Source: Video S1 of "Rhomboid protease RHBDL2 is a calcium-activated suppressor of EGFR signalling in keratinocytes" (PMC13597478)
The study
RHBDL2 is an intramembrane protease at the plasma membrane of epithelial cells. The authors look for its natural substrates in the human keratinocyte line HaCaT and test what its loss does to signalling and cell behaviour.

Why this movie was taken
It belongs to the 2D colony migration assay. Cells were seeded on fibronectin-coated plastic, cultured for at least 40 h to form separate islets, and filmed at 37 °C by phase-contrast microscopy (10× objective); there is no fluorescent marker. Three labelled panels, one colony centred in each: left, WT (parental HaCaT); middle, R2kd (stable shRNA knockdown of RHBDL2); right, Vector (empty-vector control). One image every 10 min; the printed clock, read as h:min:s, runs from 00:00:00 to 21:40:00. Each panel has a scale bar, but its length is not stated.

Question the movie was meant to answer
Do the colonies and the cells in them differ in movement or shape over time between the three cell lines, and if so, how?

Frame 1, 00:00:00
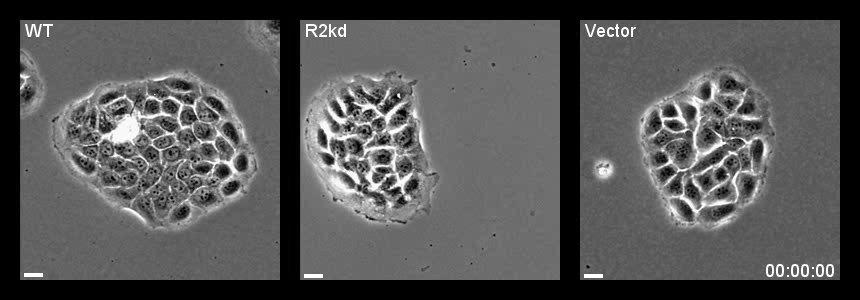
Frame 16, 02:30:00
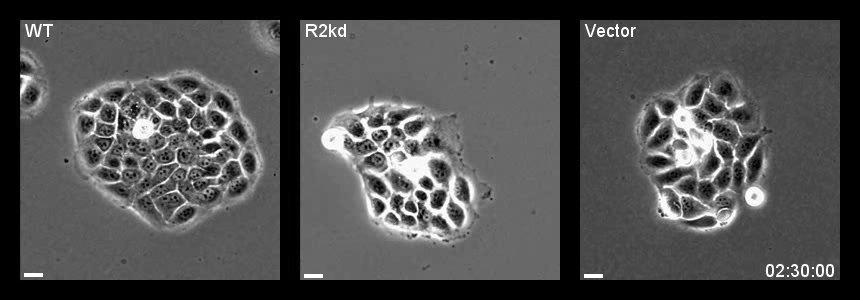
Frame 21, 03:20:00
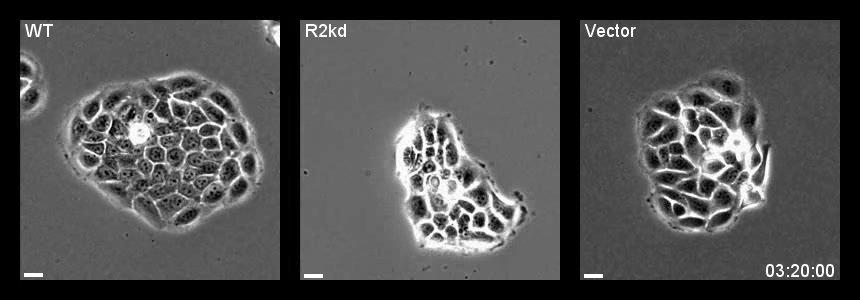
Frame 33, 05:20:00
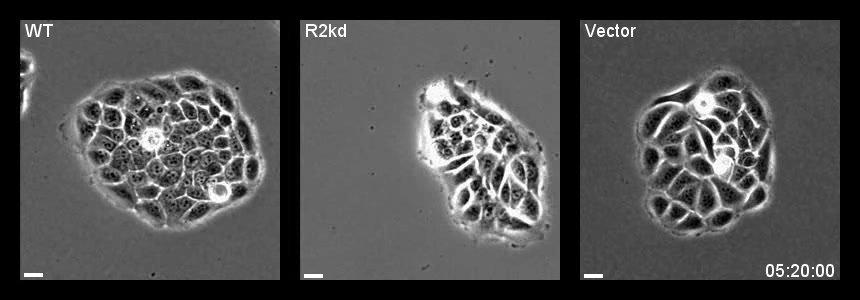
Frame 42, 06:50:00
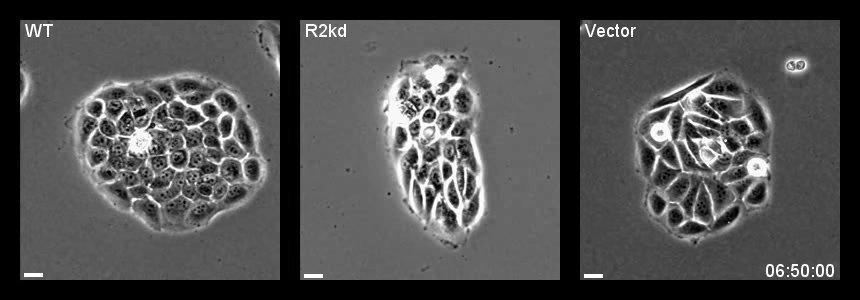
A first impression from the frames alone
R2kd reversals look quasi-periodic and retrace the same corridor. The notes treat the reversals as separate repolarizations. In the ordered frames, the islet shuttles between the two sides of its field. Turning points fall near 04:50, 10:20, 15:20 and 19:10 to 19:50, so runs last roughly 4 to 5.5 h, and a new run has begun by the end. The islet returns over ground it has just crossed instead of choosing a fresh direction. Inference: this could be a slow polarity oscillator (for example delayed inhibition of an old front or a refractory flank). It could also be guidance by matrix or fibronectin remodelling left on the earlier track. Four turns in one islet do not establish a period, and the turns near the field limits could partly reflect how the field was chosen.

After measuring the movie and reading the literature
Knockdown skin-cell islet shuttles back and forth
One islet of skin cells lacking RHBDL2 reversed direction four times in 22 hours, with about five hours between turns, and cells in one of the two control islets swayed in place every four hours, but one islet per cell line cannot show what causes either rhythm.

The source paper calls RHBDL2-knockdown colonies more mobile than 'largely static' controls. The first reader saw that the knockdown islet shuttles. That is correct for the one islet shown. After about two hours near rest it crosses its field rightward, returns, crosses, returns and sets out again. Velocity reverses at 4.8, 10.3, 15.2 and 19.8 h, giving three complete runs of 5.5, 4.8 and 4.7 h. Unclipped edges agree, x drift is about 1 px, and tile tracking reproduces the result. Cells along the islet reverse nearly together, though turns 3 and 4 are more gradual.

Is it periodic? The experiments that would decide, many islets tracked for longer, cannot be run here, and one test came out against: the spectral test is not significant (p 0.075). Velocity autocorrelation does favour a rhythm (-0.58 at 5.0 h, 0.44 at 9.2 h, p at most 0.002), even allowing for the chosen axis, but the latter test also flags the irregular Vector colony. A range-limited walker that turns four times is this regular in 1.3-2.3% of cases. 'Quasi-periodic' is a fair description; a period is not established.

Does it retrace? Runs 2-4 put 87, 93 and 99% of new front on old ground, above the 65, 75 and 87% from random turns within the panel (p 0.003), with some inflation from mask flicker. Turns near 180 degrees are largely what the panel limit gives (median 157). 'Same corridor' is loosely true.

The controls split. Cells in the WT colony sway together about every 4.2 h, in both halves of the record, while the outline hardly moves. Vector has no clear rhythm. So in 1 of 2 control colonies an hours-long collective rhythm exists without knockdown; whether it is the same phenomenon as the R2kd shuttle, at less than half its period, is inference.

Mechanism is untested. A collective polarity oscillation is my first choice (0.4). Footprint memory, known for single cells on lines (PMC8257581), fits turn 1 but poorly fits turn 4, which followed only 2% fresh ground, and amplitude does not grow. Chance, and neighbours outside the crop, remain possible.

The text passages read do not report reversals. Fig. 2D, which superimposes outlines of this experiment, could not be opened, nor any supplement. Oscillating sheets are known (Peyret 2019, unopened). What is left as new is one free multicellular keratinocyte islet shuttling on an open surface: a single case, worth tracking in the authors' other colonies.

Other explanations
(a) Footprint or matrix memory, about 0.25. For: runs 2-4 retrace more than a panel-limited random-angle null (p 0.003); turn 1 follows 67-89% virgin front. Against as sole cause: turns 3 and 4 follow only 6-17% and 2% virgin front; amplitude does not grow (130, 136, 104 px) as it does in PMC8257581; WT cells sway while their outline hardly moves. Ground occupied before filming is unknown. Untested.
(b) Chance reversals plus a showcase islet kept in view, about 0.2. For: n = 1, post hoc; near-180-degree turns are largely expected from the panel limit (median 157 degrees); given four turns, such regularity occurs in 1.3-2.3%; spectral test not significant. Against: autocorrelation p at most 0.002, retracing p 0.003.
(c) Unseen neighbours or coating edges beyond the crop, about 0.15. For: the islet touches the left border near turns 2 and 4 and the right near turns 1 and 3. Against: no neighbour enters there in the sampled frames. Untested.
(d) Stage drift or splicing, below 0.01: x drift about 1 px against runs over 100 px; panels move independently.

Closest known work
Nearest opened: PMC8257581 (passages). Same: cells reverse repeatedly and return over their own track, periods up to 20 h. Differs: isolated MDCK, Caco2 and RPE1 cells, oscillating on 1D fibronectin lines, with growing amplitude in MDCK (no noticeable growth in RPE1, where the authors leave another origin open). Left as new: one multicellular keratinocyte islet doing so on an unpatterned coated surface, without growing amplitude.
Probably nearer but NOT opened: Peyret 2019, 'Sustained oscillations of epithelial cell sheets', PMC6697349 (not in the open collection; title seen). From memory, unverified: hours-scale oscillations in confined sheets including HaCaT. If so, the WT sway is the same kind.
Also opened in passages: PMC6131553, EGFR-dependent coordinated keratinocyte migration, no islet reversals found; PMC9943890, unconfined T84 colonies rotate; PMC13743076, 'oscillatory' protrusions through pores, unrelated; PMC6904747, short keratinocyte locomotion recordings.

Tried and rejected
Drift and clipping as the source of turns: rejected. Reversal wave across R2kd: not supported, quarters turn nearly together; WT quarters show up to 0.5 h lag. WT rotation or radial breathing as the rhythm: no clear lobes. y-flow p values and the WT and Vector principal-axis p values not relied on: contaminated by frame-to-frame y jitter. Background optical flow not used for drift, it leaks from the colony (correlation 0.64-0.89). First null run crashed partway and was repeated. My earlier use of near-180-degree turn angles as strong evidence is withdrawn after the panel-limited null.

